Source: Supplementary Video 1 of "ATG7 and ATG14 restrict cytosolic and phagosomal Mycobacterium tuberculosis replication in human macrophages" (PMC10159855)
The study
The authors make human macrophages from induced pluripotent stem cells (iPSDM), delete the autophagy genes ATG7 or ATG14 with CRISPR-Cas9, infect the cells with Mycobacterium tuberculosis (Mtb), and use imaging to test what these genes do during infection.

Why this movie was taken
It follows the same live infected cells over days, instead of separate snapshots. Top panel: wild-type (WT) macrophages; bottom panel: ATG14 knockout (KO) macrophages. Both were infected with wild-type Mtb (target of one bacterium per cell, 2 h uptake, then washed). Grey is brightfield. Green is Mtb expressing the fluorescent protein E2-Crimson, shown in false colour. Red is propidium iodide (PI), present in the medium, which marks cells whose plasma membrane has lost integrity. Each image is a maximum projection of five planes 1 µm apart from a single field, taken with a 40x objective every 1.5 h; the printed clock runs from 0.0 to 93.0 h. Scale bar 50 µm.

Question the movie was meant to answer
In each genotype, how do the amount of bacteria and the state of the macrophages, including PI staining, change over time, and how are the two related?

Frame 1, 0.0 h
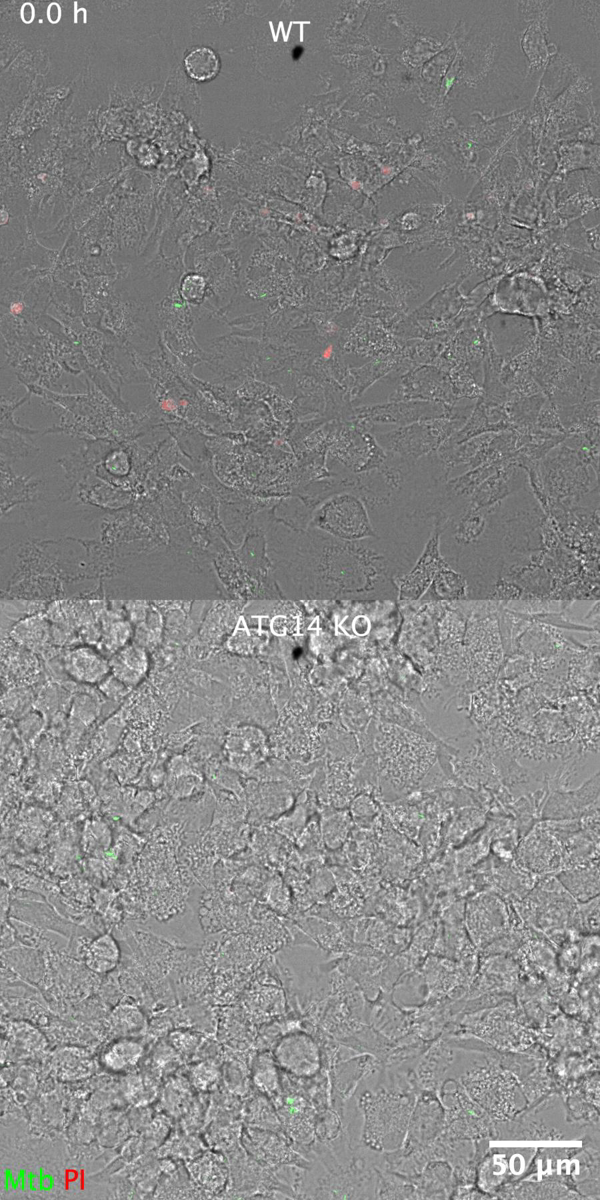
These human macrophages take up Mtb into phagosomes, which they normally try to acidify and fuse with lysosomes. From other work, Mtb resists this and damages the phagosome membrane through its ESX-1 secretion system. Autophagy can then capture the exposed bacteria or damaged compartments. ATG14 directs the VPS34 lipid kinase complex to the sites where autophagosomes form, and also helps autophagosomes fuse with lysosomes. Deleting it should therefore weaken both steps, and the movie tests whether macrophages without it still restrain Mtb and stay alive. PI enters only when the plasma membrane fails and then binds nucleic acids, so it reports lytic death but not its mechanism.

At the start, both populations carry a light bacterial load: Mtb appears as scattered specks and a few small clumps, and many macrophages show none. Most cells in both genotypes exclude PI. The WT macrophages are mostly flat and spread, with a few rounded cells and several PI-positive spots, probably cells or remnants that died before or during uptake. The KO macrophages are almost free of PI but more crowded, with many rounded, granular cells. That difference in density means total bacterial signal or numbers of dead cells cannot be compared directly between the two fields.

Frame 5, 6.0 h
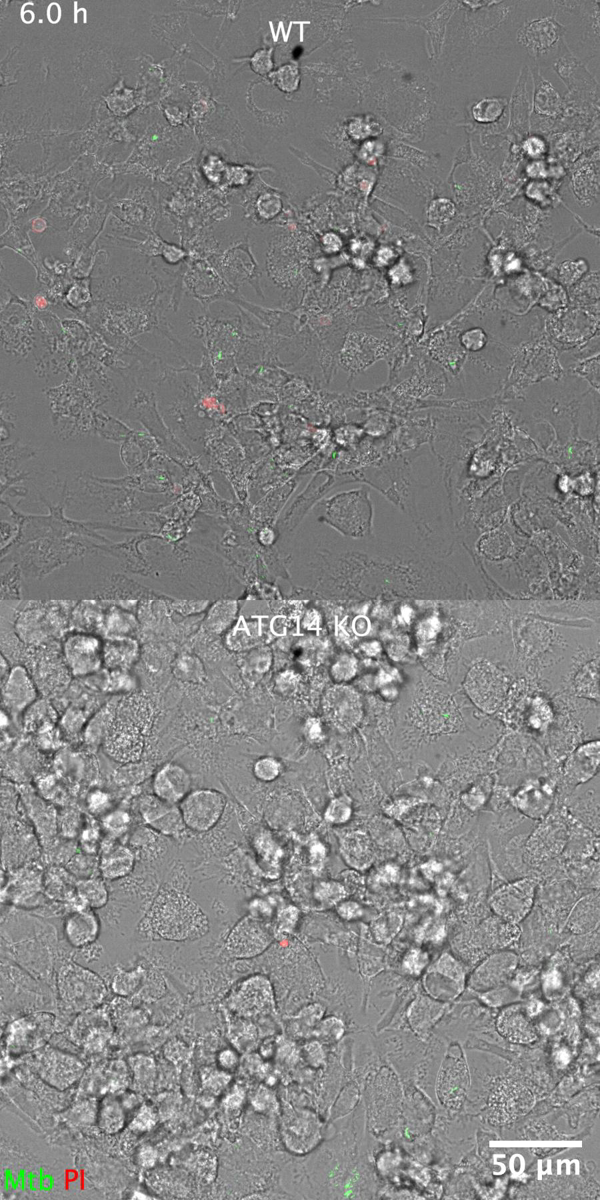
Macrophages of both genotypes are pulling in their spread edges, rounding up and gathering into clusters, but nearly all still keep PI out. The change builds from 1.5 h onward and is most extensive in the crowded KO field, where thick, refractile cells pile together and leave open gaps. Some large, granular macrophages stay flat. Because WT cells do the same, and most rounded cells contain no visible Mtb, bacterial load in each cell is unlikely to be the trigger. Loosened adhesion, migration toward neighbours or a shared response to infection and handling are likelier.

Mtb remains sparse. Macrophages move and appear to carry their bacteria with them, and with a doubling time near a day, little growth is expected yet. The shallow stack may miss bacteria lifted inside rounded cells, so small losses are not evidence of killing. Some WT PI-positive bodies persist in place, while KO shows only one obvious PI spot. Early rounding therefore precedes any widespread membrane failure, and loss of ATG14 has not caused rapid lysis.

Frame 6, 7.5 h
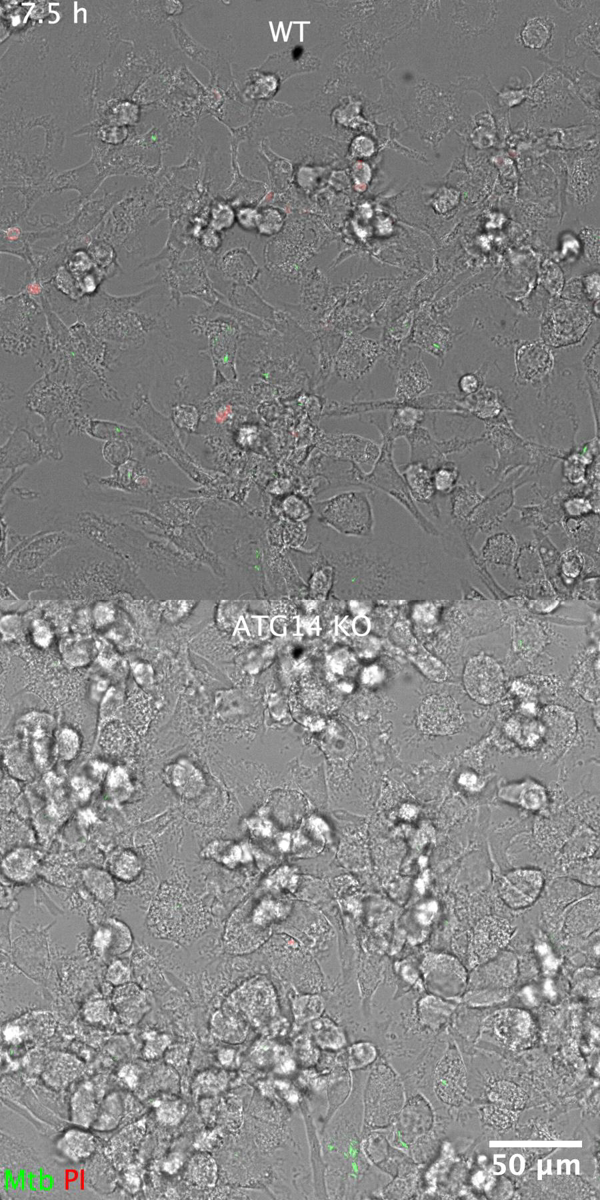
Macrophages in both genotypes keep rearranging, which shows that most rounded cells are alive and motile rather than dying. In the KO field, a group of smooth, rounded cells beside a gap has broken up. A cell now near that site has a thick body with a thin, granular skirt spread around it, while refractile cells nearby have drawn into a tighter clump. The 1.5 h gap prevents certain tracking, but this much exchange suggests active actin-based crawling and changing adhesion, so the earlier rounding now looks at least partly reversible. Some large KO cells have outlines that enclose refractile bodies; this could be engulfment or simply overlap.

PI stays confined to a few WT bodies and a faint KO spot, so membranes remain intact through this reshaping. Mtb is still sparse. A faint speck now visible over a flat, granular KO macrophage could reflect uptake, transport or a focus change, and does not demonstrate growth.

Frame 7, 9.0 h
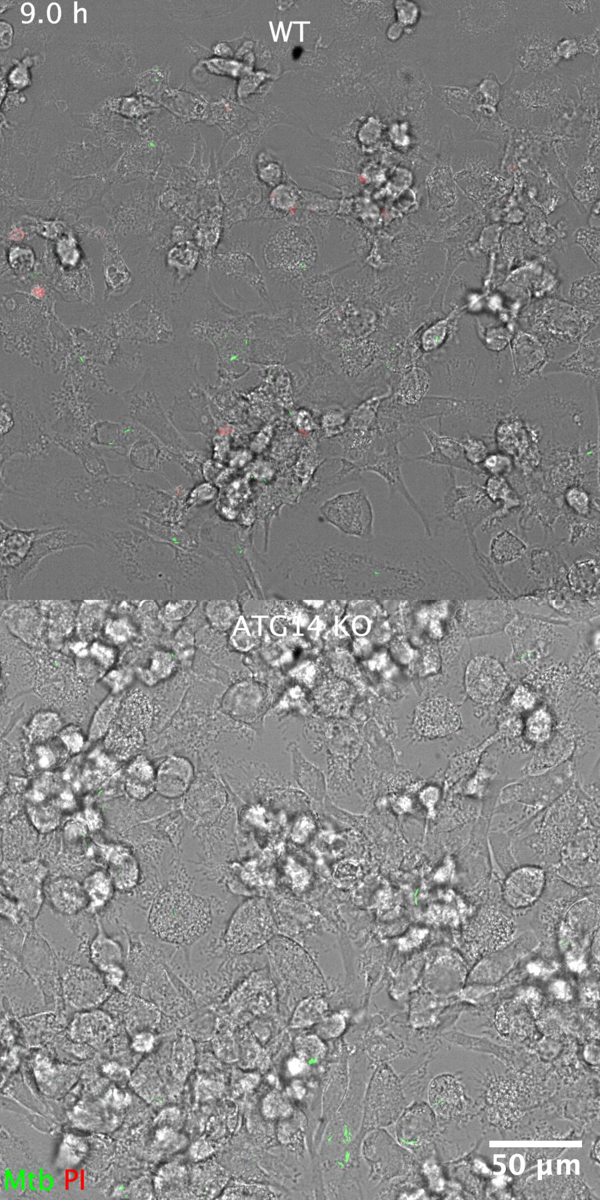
Macrophages of both genotypes keep crawling and exchanging neighbours. WT cells now gather into compact groups as well, the largest forming in the lower centre of their field while an earlier row of rounded cells has dispersed. Clustering is therefore not peculiar to ATG14 loss.

In KO, two refractile groups have merged. The large flat macrophage that seemed to enclose refractile bodies now lies clear beside them, so that earlier view was more likely overlapping cells than engulfment. Several small WT PI-positive bodies lie in or beside the new clusters. Live macrophages may be gathering or clearing debris, although uptake is not resolved. KO remains almost free of PI, and its faint earlier spot is no longer evident.

Mtb stays sparse. The speck persists in the flat, granular KO macrophage, supporting a real cell-associated bacterium there. Signals that have appeared elsewhere among KO clusters probably reflect transport or focus, because 1.5 h is too short for appreciable growth.

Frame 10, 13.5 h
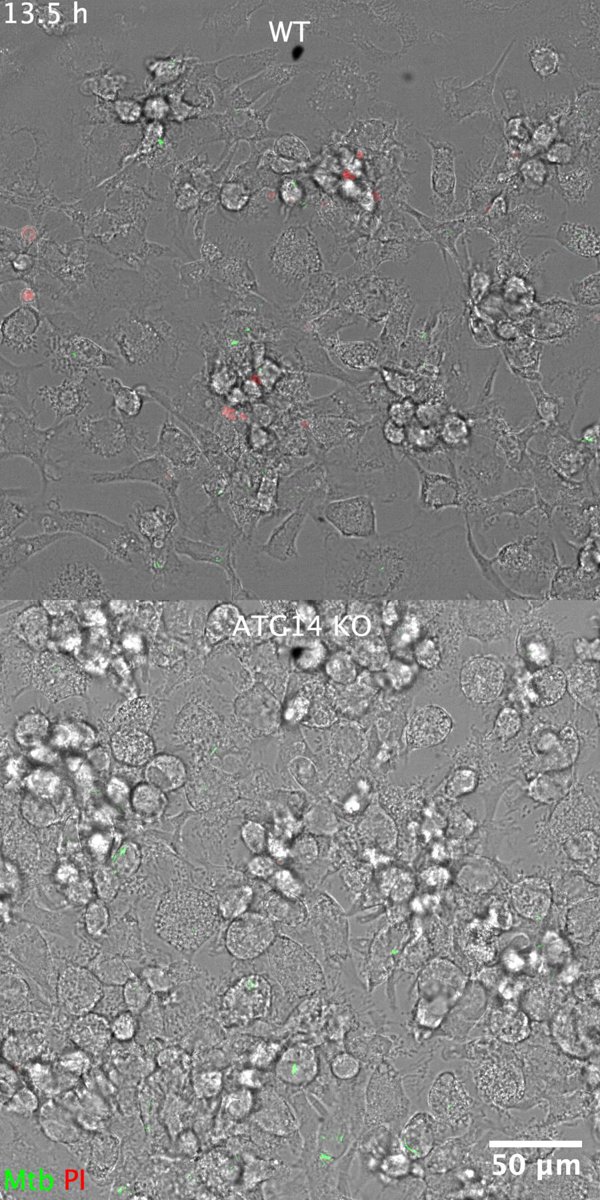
Macrophages of both genotypes keep exchanging neighbours, but the KO field is now partly relaxing: its central refractile group breaks into smaller clumps, and spread, granular cells occupy more of the space around them. This strengthens the view that rounding is a reversible change in adhesion rather than early death.

In WT, clusters also break and re-form, and several now hold PI-positive material. PI becomes more compact and brighter inside the upper cluster and the shrinking lower-central one, while two bodies at the left edge stay put. Crawling macrophages are probably gathering around corpses and perhaps clearing them, though a few new deaths within the clusters are possible. Most neighbouring cells still exclude PI, as do nearly all KO cells.

Mtb remains sparse in both. A brighter KO patch beside the left-hand cluster appears where only specks were seen, and a rounded KO cell lower down carries a distinct clump. Transport, grouping or focus explains these better than replication, since 4.5 h is only a fraction of a doubling.

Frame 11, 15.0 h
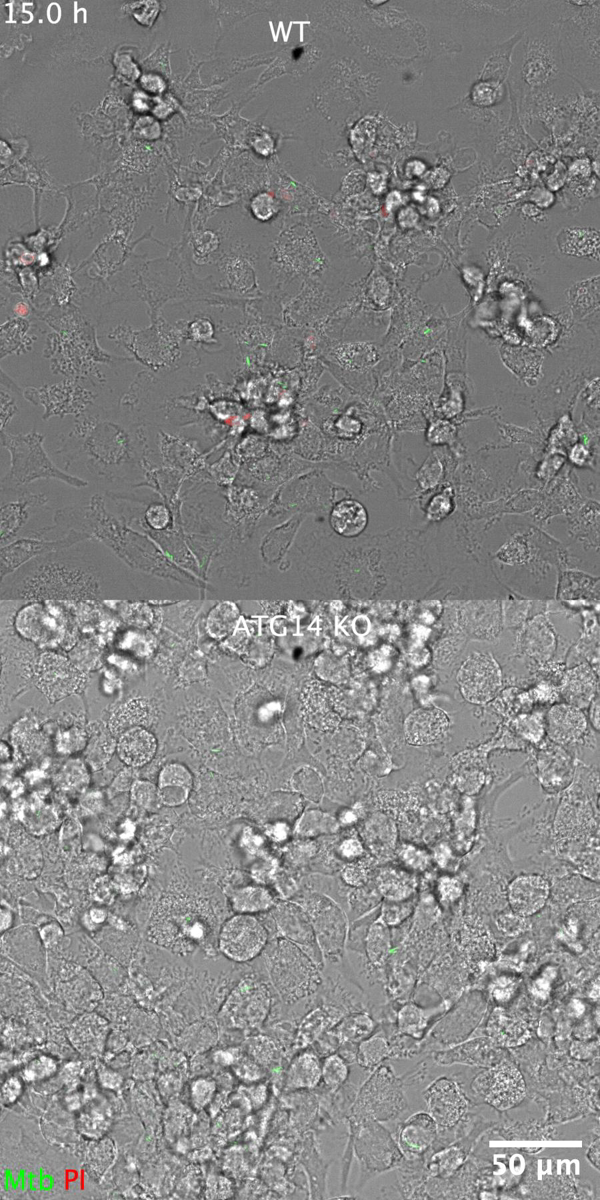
Living WT macrophages are probably gathering around dead material and redistributing it. A new compact cluster has formed at the left edge, where one of the two long-stationary PI-positive bodies lay, while the other remains PI-positive just below. The lower-central cluster has regrown around its PI-positive material. The upper cluster has lost most of its PI signal, and specks now sit by a rounded cell nearby. Dispersal, digestion after uptake or a focus shift could explain that loss; repair of dead cells could not.

KO macrophages also keep moving without clear new PI entry. Refractile bodies now overlie two flat, granular cells, but crawling over them and engulfment cannot be told apart.

Mtb shows no convincing growth. A rod over a flat KO macrophage has turned without obviously lengthening, consistent with movement inside or with the cell. The bright patch beside the left-hand KO cluster has gone, which supports transport or focus rather than replication as its source, and does not demonstrate killing.

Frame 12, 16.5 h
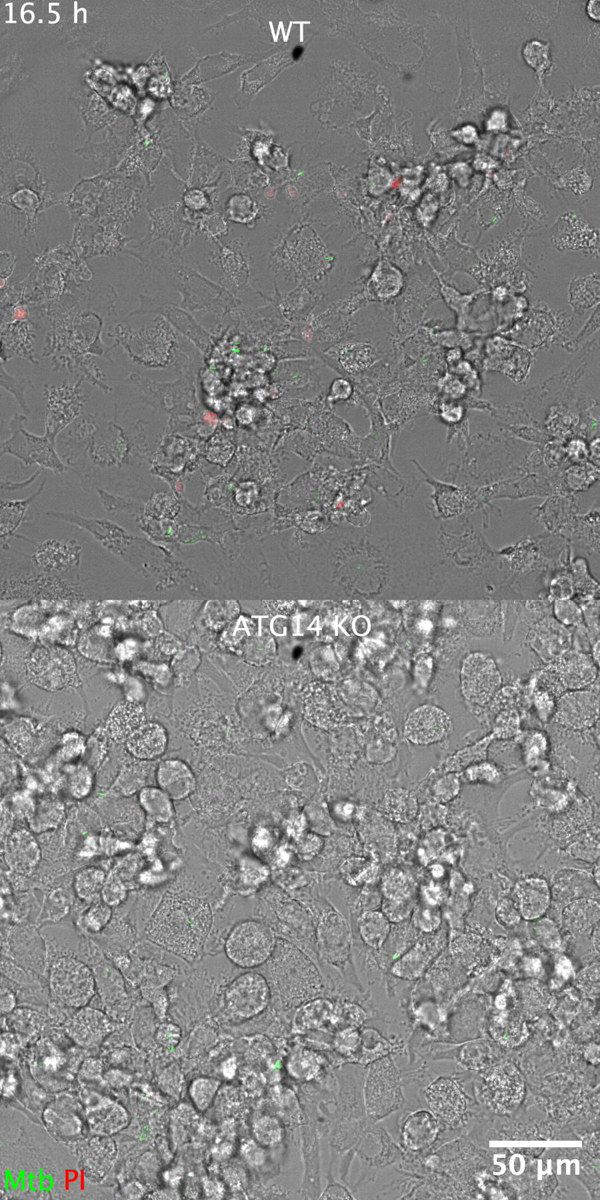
Macrophages in both genotypes are still crawling, and the WT clusters around dead material prove short-lived. The compact group that formed at the WT left edge has already dispersed, leaving PI-positive material behind, so gathering there did not clear it all. A bright PI-positive body is again present in the upper cluster, so movement or focus explains its dimming at 15.0 h better than digestion. The lower-central cluster remains compact, but its PI signal now sits mainly at the lower margin. Fainter specks lie among WT cells below, which could be carried fragments or new deaths.

In KO, the refractile body has left the flat, granular macrophage below the central group, while the one above it has become broader and less refractile. Mobile cells passing over and spreading now seem likelier than engulfment, although rapid breakdown of ingested material is not excluded. KO macrophages still show no clear PI entry.

The rod over the upper flat KO macrophage has turned again at similar length, and a bacterium persists in the lower one. These cells therefore carry Mtb with intact membranes, without measurable growth so far.

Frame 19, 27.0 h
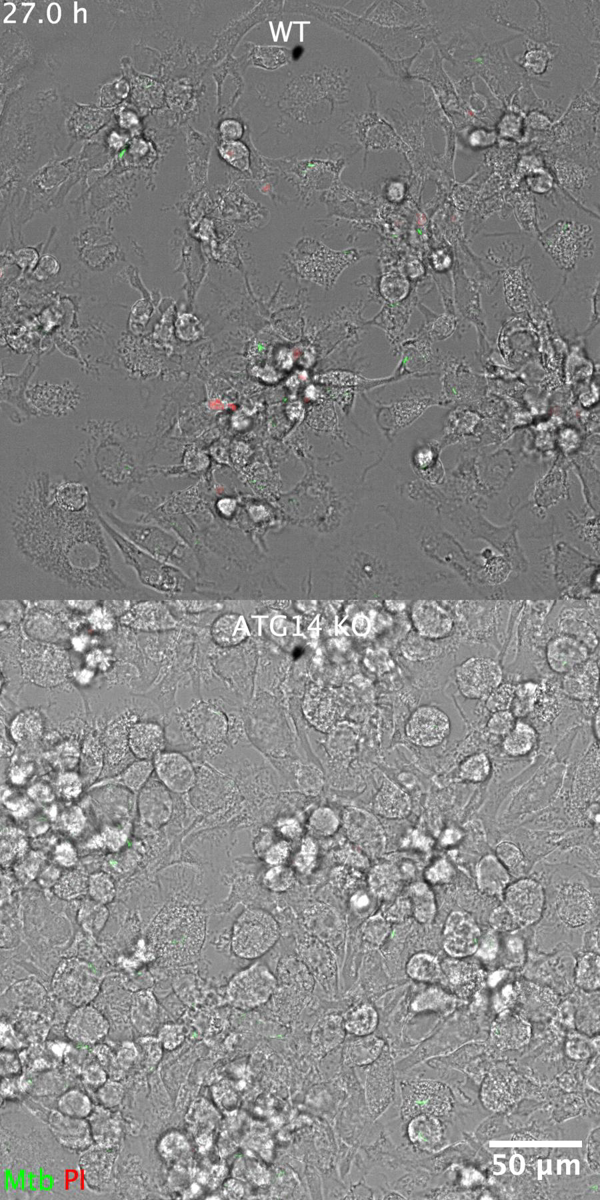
Macrophages of both genotypes keep cycling between clustering and spreading, so this behaviour lasts through the first day without a wave of membrane failure. In WT, the lower-central cluster breaks up and another gathers close by, while a PI-positive body beside it stays almost in place for most of the 10.5 h. Some dead material is therefore left uncleared despite repeated contact with live cells. At lower left, a large WT macrophage lies broadly flattened, with a clear round compartment about 18 µm across, probably a vacuole.

In KO, refractile cells pack into a larger left-hand group and the central groups re-form. The field remains almost PI-free; one faint spot in an upper refractile group needs to persist before it counts as a death.

A bright Mtb clump accompanied a smooth, rounded KO macrophage for several hours, then vanished while a similar cell remained there, PI-negative. Another patch shows beside the left-hand cluster at 21.0–22.5 h and dwindles. Visible KO Mtb rises more than fourfold to 24.0 h, partly from an aggregate at the field edge, and falls back by 27.0 h. Swings this fast in both directions reflect transport or focus, not growth and killing. One doubling is plausible by now, but these signals cannot establish it.

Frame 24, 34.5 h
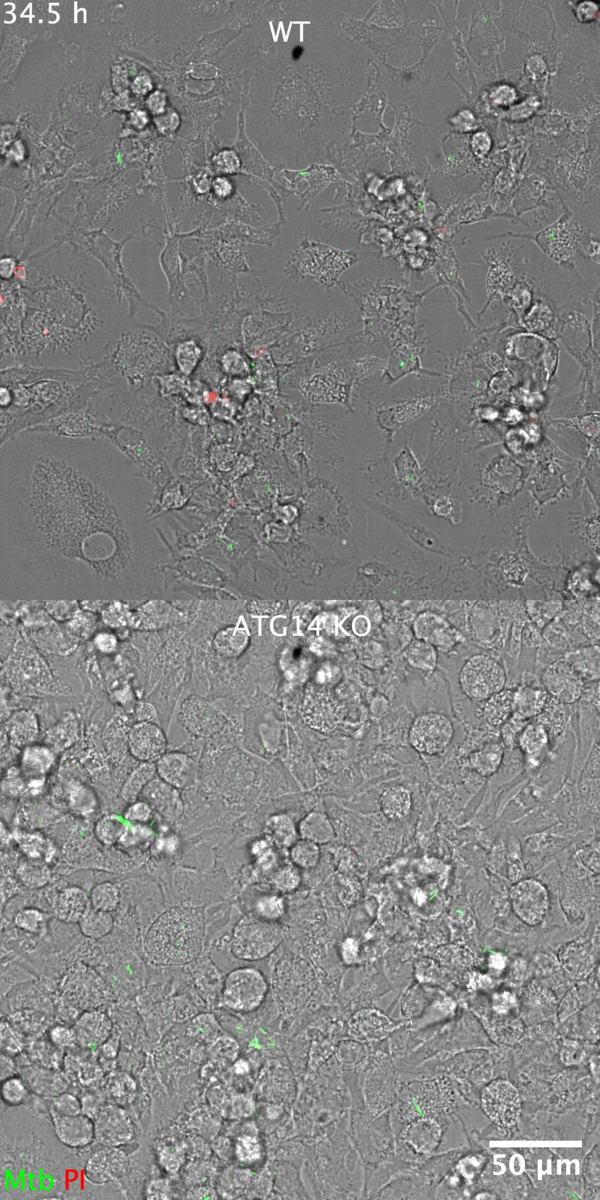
Mtb in the KO field now forms a lasting aggregate beside the left-hand macrophage cluster. Specks gave way to a much larger clump by 28.5 h, and its visible area about doubles again by 33.0 h. That is too fast for replication alone, since Mtb doubles in about a day even in dead human macrophages (PMC5319838), so gathering or a focus shift probably contributed most. A patch of similar size lay close by at 21.0–22.5 h, so these may be the same bacteria spreading back into view. This time the signal persists for 6 h as an elongated bundle. Mtb daughters often remain attached side by side, so local growth may also contribute. By 34.5 h, refractile macrophages crowd onto the bundle, though whether it lies inside one is unclear. Nearby cells exclude PI, so this aggregate has not yet been accompanied by detectable lysis. A second KO clump in the lower centre is too recent to interpret as growth.

KO clusters partly disperse, and the faint upper PI spot fades, leaving no confirmed death. WT macrophages keep regrouping around PI-positive material in the lower centre; more persists at the left edge, either carried in or newly dead. WT Mtb remains scattered, with no comparable bundle, but one field cannot attribute this to ATG14.

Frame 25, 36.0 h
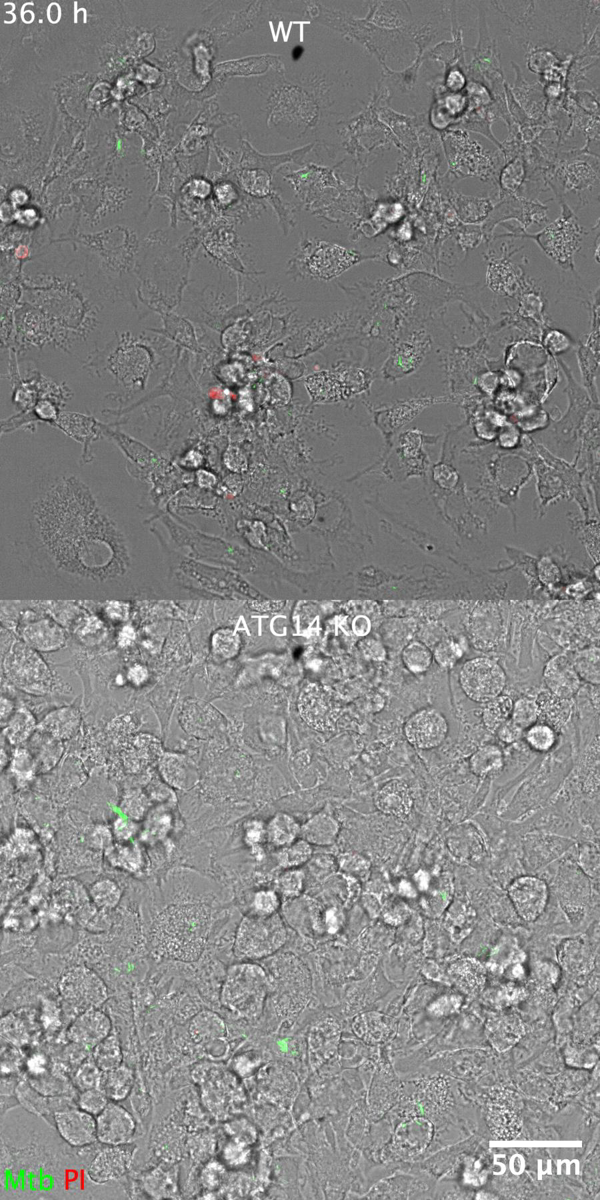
Mtb in the KO field is now held in two compact aggregates, with no accompanying lysis. The bundle in the left-hand cluster keeps about the same length, 17–20 µm, and turns only modestly while refractile macrophages rearrange around it. It is therefore more stable than any one cell's position, and its outer end projects beyond them. It could lie in a flatter cell beneath or partly outside cells; its attached, parallel bacteria suggest growth as a cord, but 1.5 h is too short to measure any.

In the lower centre, scattered Mtb specks are replaced by one dense, bright clump nearby. That is too fast for replication, so a macrophage has probably drawn in or gathered its bacteria, or a new focus has compressed the view. KO cells touching the clump exclude PI. A rounded macrophage about 25 µm away holds one pinpoint of PI, more like an ingested fragment than a stained nucleus.

WT macrophages tighten again around the lower-central PI-positive material, while PI at the left edge decreases. One granular WT macrophage now shows a more distinct group of Mtb and remains PI-negative, so bacterial grouping is not exclusive to KO.

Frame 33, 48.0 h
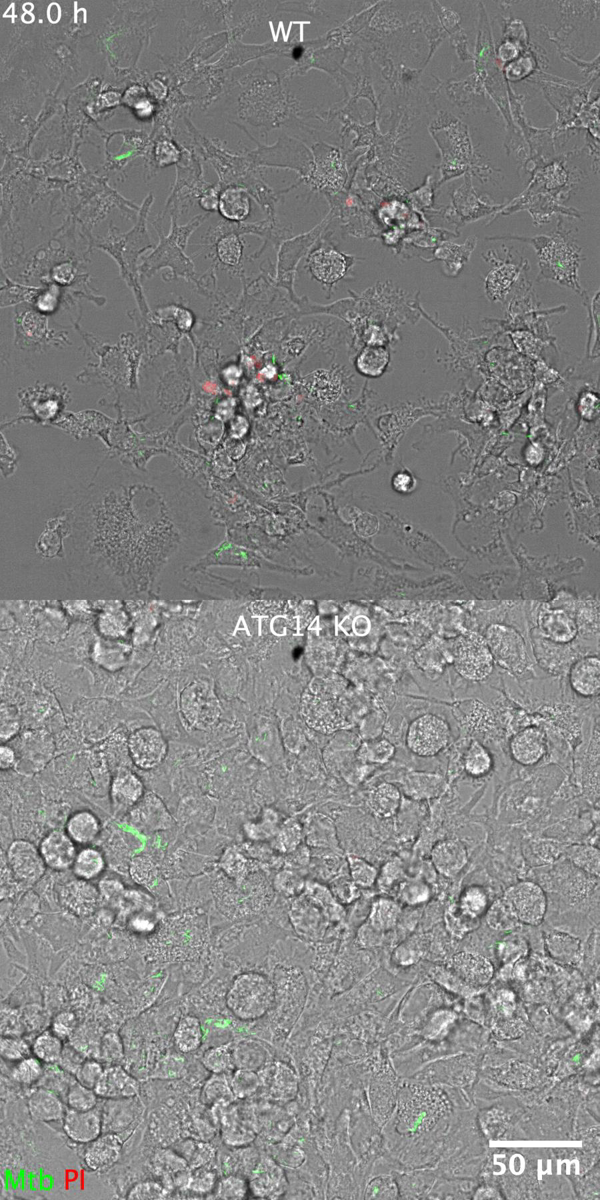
Mtb is now probably multiplying in both genotypes, without a wave of macrophage lysis. Its visible area roughly doubles in each field over 12 h, and KO is more than twofold ahead throughout. The KO bundle curves into a hook and its visible area grows about 1.6-fold. Much of that comes in one step at 37.5 h, when it bends and nearby rods appear, so only the slower part clearly fits daughters staying attached as a cord. The lower-central KO clump opened into a branched group within 1.5 h, so its compactness reflected gathering or folding. A flat, granular KO macrophage at lower right also carries a clearer group of rods while remaining PI-negative.

In WT, the upper-left Mtb speck becomes an elongated bundle and rods build up in a flattened cell at lower centre, so the earlier lack of WT bundles was partly a matter of time.

PI persists in the lower-central WT cluster and appears in the upper-right-central one, where Mtb is also present, then becomes sparse there. New deaths or gathered debris could explain it. KO shows only a faint, recurring PI spot near the upper group, so bacterial growth currently precedes widespread membrane failure.

